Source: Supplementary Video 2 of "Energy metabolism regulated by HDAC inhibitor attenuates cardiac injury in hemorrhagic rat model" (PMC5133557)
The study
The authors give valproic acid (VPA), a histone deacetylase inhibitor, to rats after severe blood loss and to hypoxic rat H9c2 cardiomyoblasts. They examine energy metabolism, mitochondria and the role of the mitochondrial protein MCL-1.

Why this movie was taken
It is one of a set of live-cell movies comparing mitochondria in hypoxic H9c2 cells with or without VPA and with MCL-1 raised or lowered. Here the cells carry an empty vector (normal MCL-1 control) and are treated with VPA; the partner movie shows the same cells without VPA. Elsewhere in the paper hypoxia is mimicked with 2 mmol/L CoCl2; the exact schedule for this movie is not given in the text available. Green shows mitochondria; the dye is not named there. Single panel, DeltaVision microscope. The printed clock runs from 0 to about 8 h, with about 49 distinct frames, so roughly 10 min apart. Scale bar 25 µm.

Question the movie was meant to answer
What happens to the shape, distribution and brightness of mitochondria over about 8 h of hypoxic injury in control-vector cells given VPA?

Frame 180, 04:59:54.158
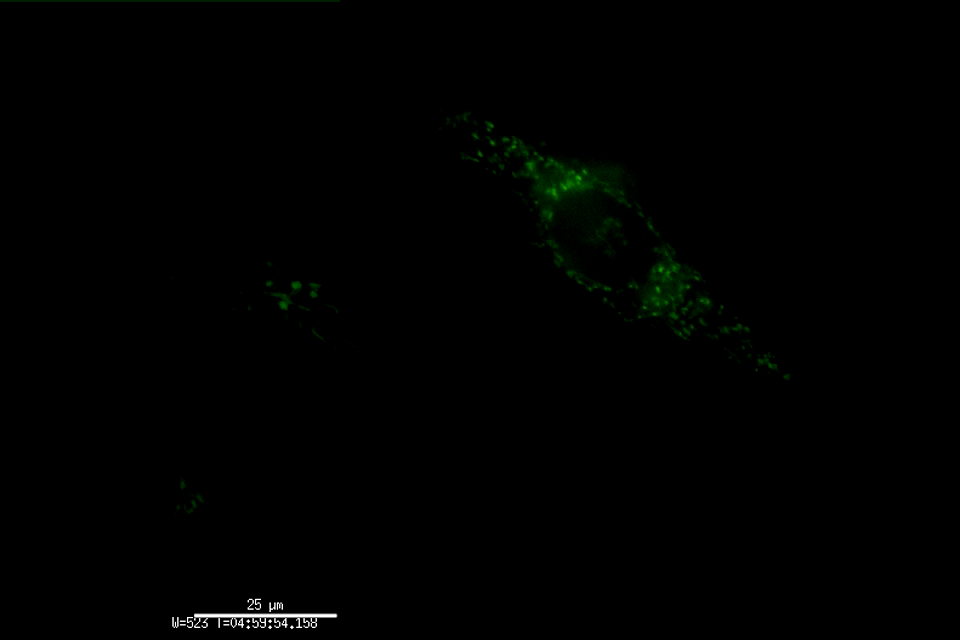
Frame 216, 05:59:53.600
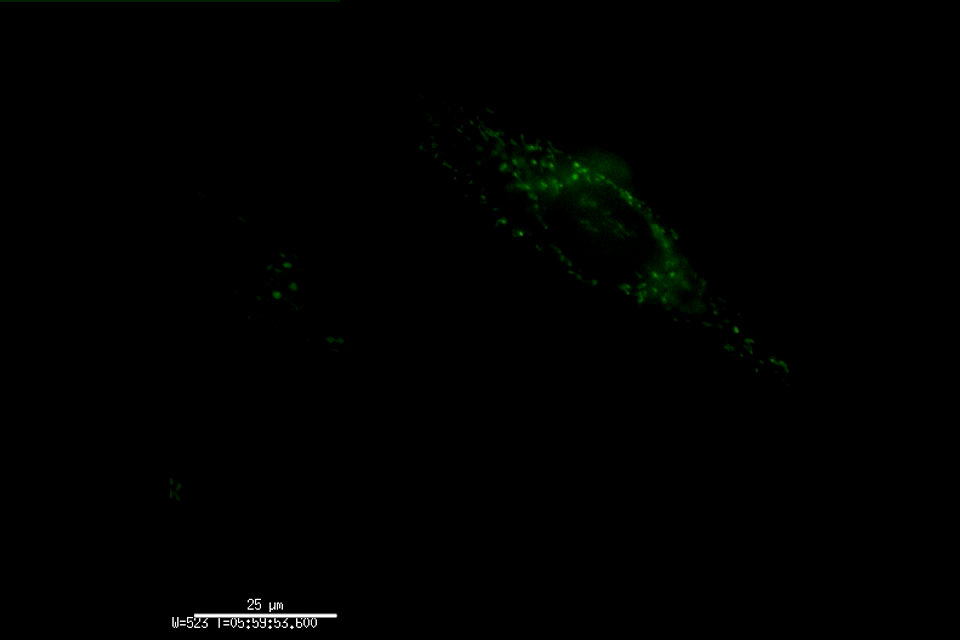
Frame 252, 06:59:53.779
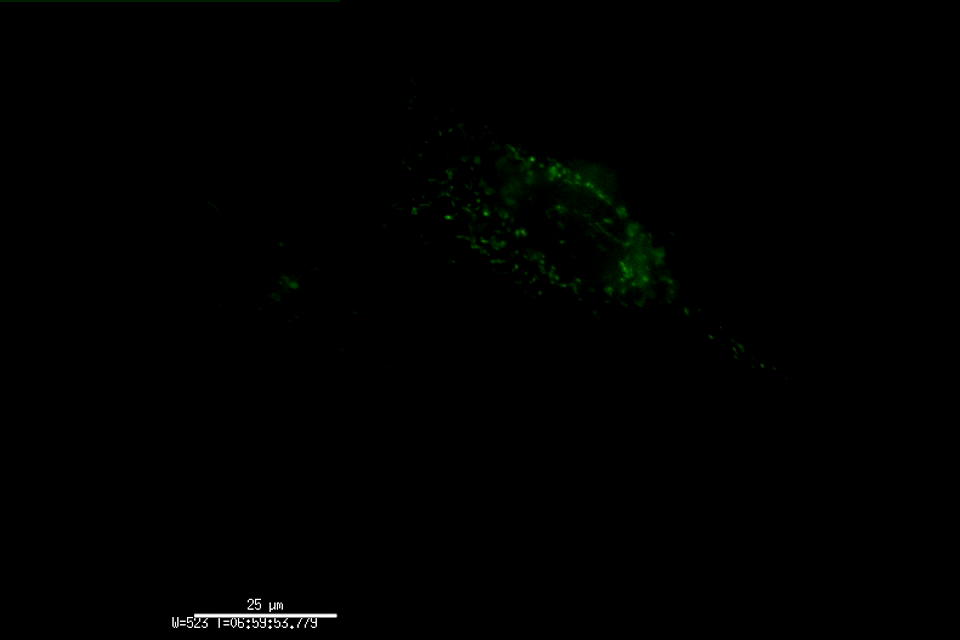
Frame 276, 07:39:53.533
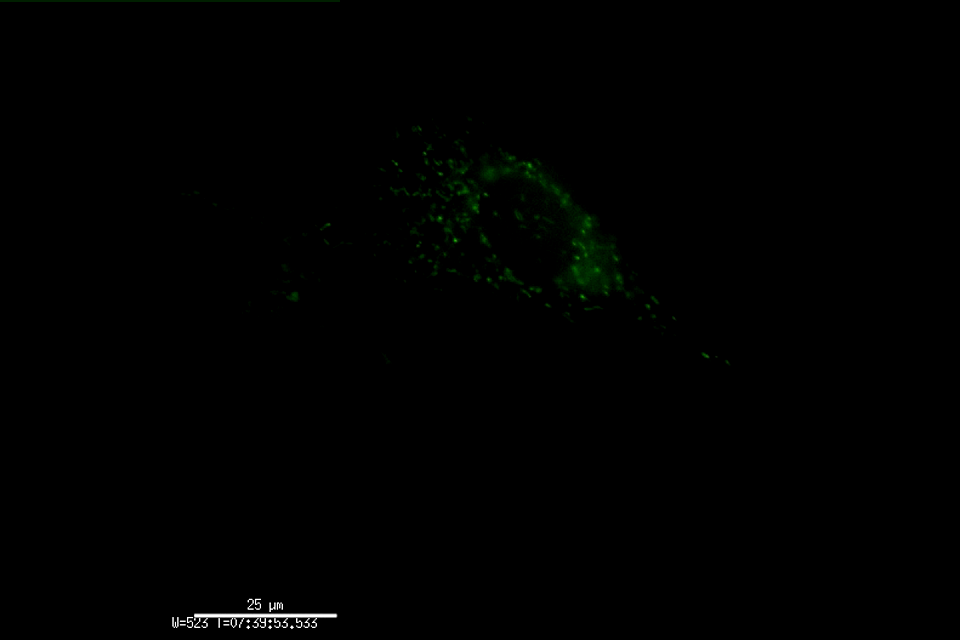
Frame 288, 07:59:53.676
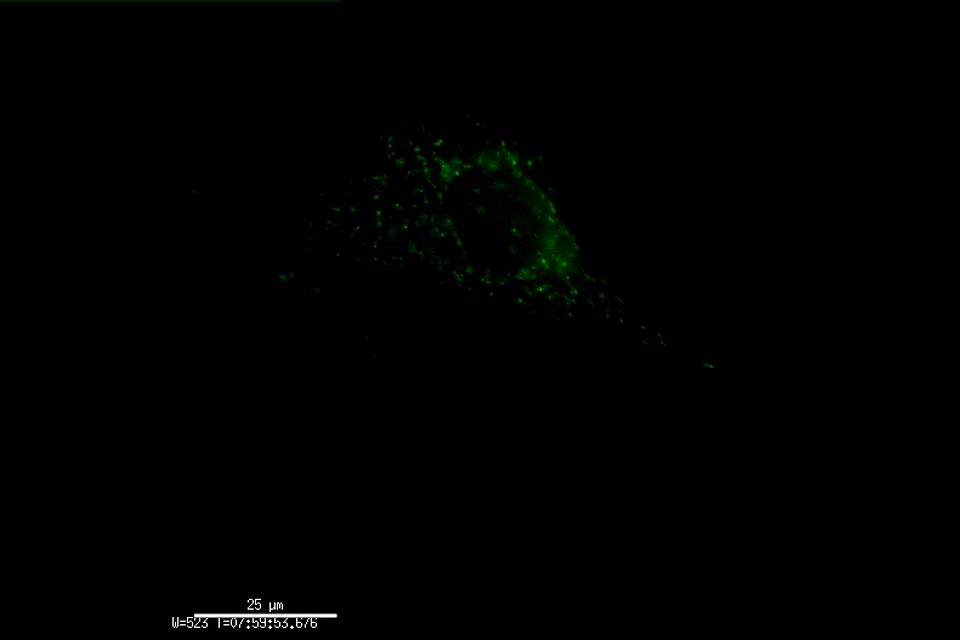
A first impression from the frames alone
Apparent mitotic rounding of a cell under hypoxic injury plus an HDAC inhibitor. The earlier summary, not these sheets, records that the bright cell rounds at about 11.2 h, becomes two-lobed at about 11.7 h, then respreads with two separating groups of mitochondria. HDAC inhibitors are generally known to slow or arrest proliferation, and hypoxia mimics often do too. A division would therefore mean this cell had passed or escaped those blocks, or that the exposure was mild. Only one group was noted to surround a clear nucleus. Failed cytokinesis, an uneven split or rounding without division are therefore all possible, and a failed or uneven split could be a drug effect.

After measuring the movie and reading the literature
Heart-derived cell rounds up, then splits lopsidedly
In one rat heart-derived cell filmed under valproic acid, rounding at about 11 hours was followed by reopening into a large part and a small part, which looks like cell division, although chromosomes were not labelled and the small part, with about a tenth of the mitochondrial signal, never showed a clear nucleus.

Limits first: no chromosome label, cell outline or z-stack exists in these files, so neither mitosis nor a second nucleus can be proved, and with no vector-cell division without VPA a drug effect cannot be tested. Everything below about the main movie is one cell.

The observation holds. The bright cell is spread around one nucleus until 10:59, is a rounded, defocused body from 11:09 to 11:29, is lobed at 11:39, and then respreads as a large and a small part that move apart.

Mitosis is the likely reading. In Videos 3 and 4 one cell each rounds for two or three frames, becomes bilobed and yields two daughters with visible nuclei. The bright cell follows a similar schedule, without a prolonged rounded stage. Against this, its shape at 11:39 has three bulges rather than two clean lobes, so I keep about 10% for rounding without mitosis.

The surprise attached to it is weak. The supplement says six hours of CoCl2 was followed by dye medium and then fresh medium with or without VPA, so the film probably shows recovery. Two comparison cells also divided, one without VPA and one with it; both had raised MCL-1.

The unusual part is the unevenness. After separation the small part holds about 9 to 13% of the signal, against 38 to 50% for the lesser control daughter. The two were not measured identically, and single-plane focus and clipped blacks may exaggerate the gap.

What the small part is cannot be told. It settles on the path of the cell's former process, ends with 7.5% of the signal when that process had reached 6.2%, and early on has no mitochondria-free space wider than 4.7 µm; this favours an anucleate lobe or regrown process. Yet it began as a lobe, held 13% at first, is twice as wide as the old process, and by the end contains a 10 µm gap that could hide a nucleus. I put the two readings at 45% and 42%. The large part's smaller nuclear hole does not decide, because the measure failed on several control daughters.

The paper does not mention dividing cells in the passages read, and Fig. 5d stops at 8 h. The nearest paper opened reports unequal mitochondrial inheritance in chick progenitors; a review describes asymmetric division of CoCl2-induced giant cancer cells. What remains is one unexplained example of a known kind. DNA label and z-stacks of many divisions, with and without VPA, would settle it.

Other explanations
1. Completed division with a small or mitochondria-poor daughter (about 42%). FOR: lobe at the right time; near-complete separation; large part's nuclear hole 0.6-0.75 of its earlier area; 10.3 µm gap at (598,327) in frame 469. AGAINST: no ringed nucleus; little mitochondria-free space at 445-451; the late gap may just be space between two clusters. The nuclear-area fall does not discriminate: the same measure gave 0.45-0.82 in Video 4 and failed on several control daughters.
2. Non-mitotic rounding with recovery, such as blebbing or partial detachment (about 10%). FOR: no DNA label or brightfield; irregular three-bulged shape at 421, unlike the clean two-lobed controls. AGAINST: timing matches the controls; the cell respreads.
3. Second group belongs to another cell (about 3%). AGAINST: it emerges continuous with the round cell at 421-439, with no cell seen at that site before; a cell with no visible label cannot be ruled out.
Not exclusive of these:
4. Focus or display exaggerates the unevenness (about 20%). FOR: single plane, clipped blacks, brightness doubling; the large part's bright haze is out of focus and inflates its share. AGAINST: the second part is in focus and still sparse at 445-469.
5. Tripolar exit (under 5%): lower bulge at 421 only.
6. VPA effect on cytokinesis (about 5%, untested): the 1 other VPA-treated division was near even, though MCL-1 was raised there.

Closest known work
Nearest opened: PMC12706016, unequal mitochondrial inheritance between sisters in chick neural progenitors by live imaging. Same: mitochondrial share of two sisters after mitosis. Differs: proven divisions, 3D volumes, near-equal cell volumes; ratios below 0.5 reported when mitochondria are forced onto a motor. 
PMC4089188 (opened): review of CoCl2-induced polyploid giant cancer cells dividing asymmetrically or by budding. Same chemical; differs in cell type, and mitochondria were not found there in the passages read. 
PMC7976564 (opened): 1% oxygen lowers H9c2 proliferation after 24 h, with no difference after short-term hypoxia; fits a division here but uses neither CoCl2 nor VPA. 
PMC5133557 (source, opened): same movie, event not described. 
Abstract or opening only: PMC3382600, asymmetric and multi-daughter division under confinement; PMC6270308, valproate and G0/G1 arrest in hepatocarcinoma cells. 
Left as new: one H9c2 example of a strongly uneven mitochondrial outcome after probable mitosis, cause unknown. None like it turned up in the 10 searches (with only titles and abstracts searched).

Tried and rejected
Control split by two-means clustering: Video 3 frame 18 caught a neighbour (minor fraction 0.05) and was discarded. The controls used Otsu thresholds and clustering, the main cell a fixed threshold and a hand-placed neck, so the contrast 9-16% versus 38-50% is large but not measured identically; clustering by position may itself favour even splits. The eye confirms two similar daughters in both controls. 
Ray-cast nuclear areas failed on several control daughters (outlines of 7-49 µm2 off the nucleus or broken); not used to infer ploidy. 
Gain 25 to find faint cytoplasm or a nucleus in the second part showed none, because blacks are clipped, so this negative does not count. 
My earlier wording that the second part carries two to three times the old process's share was too strong: the ranges are 7.5-13.3% and 1.1-6.2%, nearly touching.

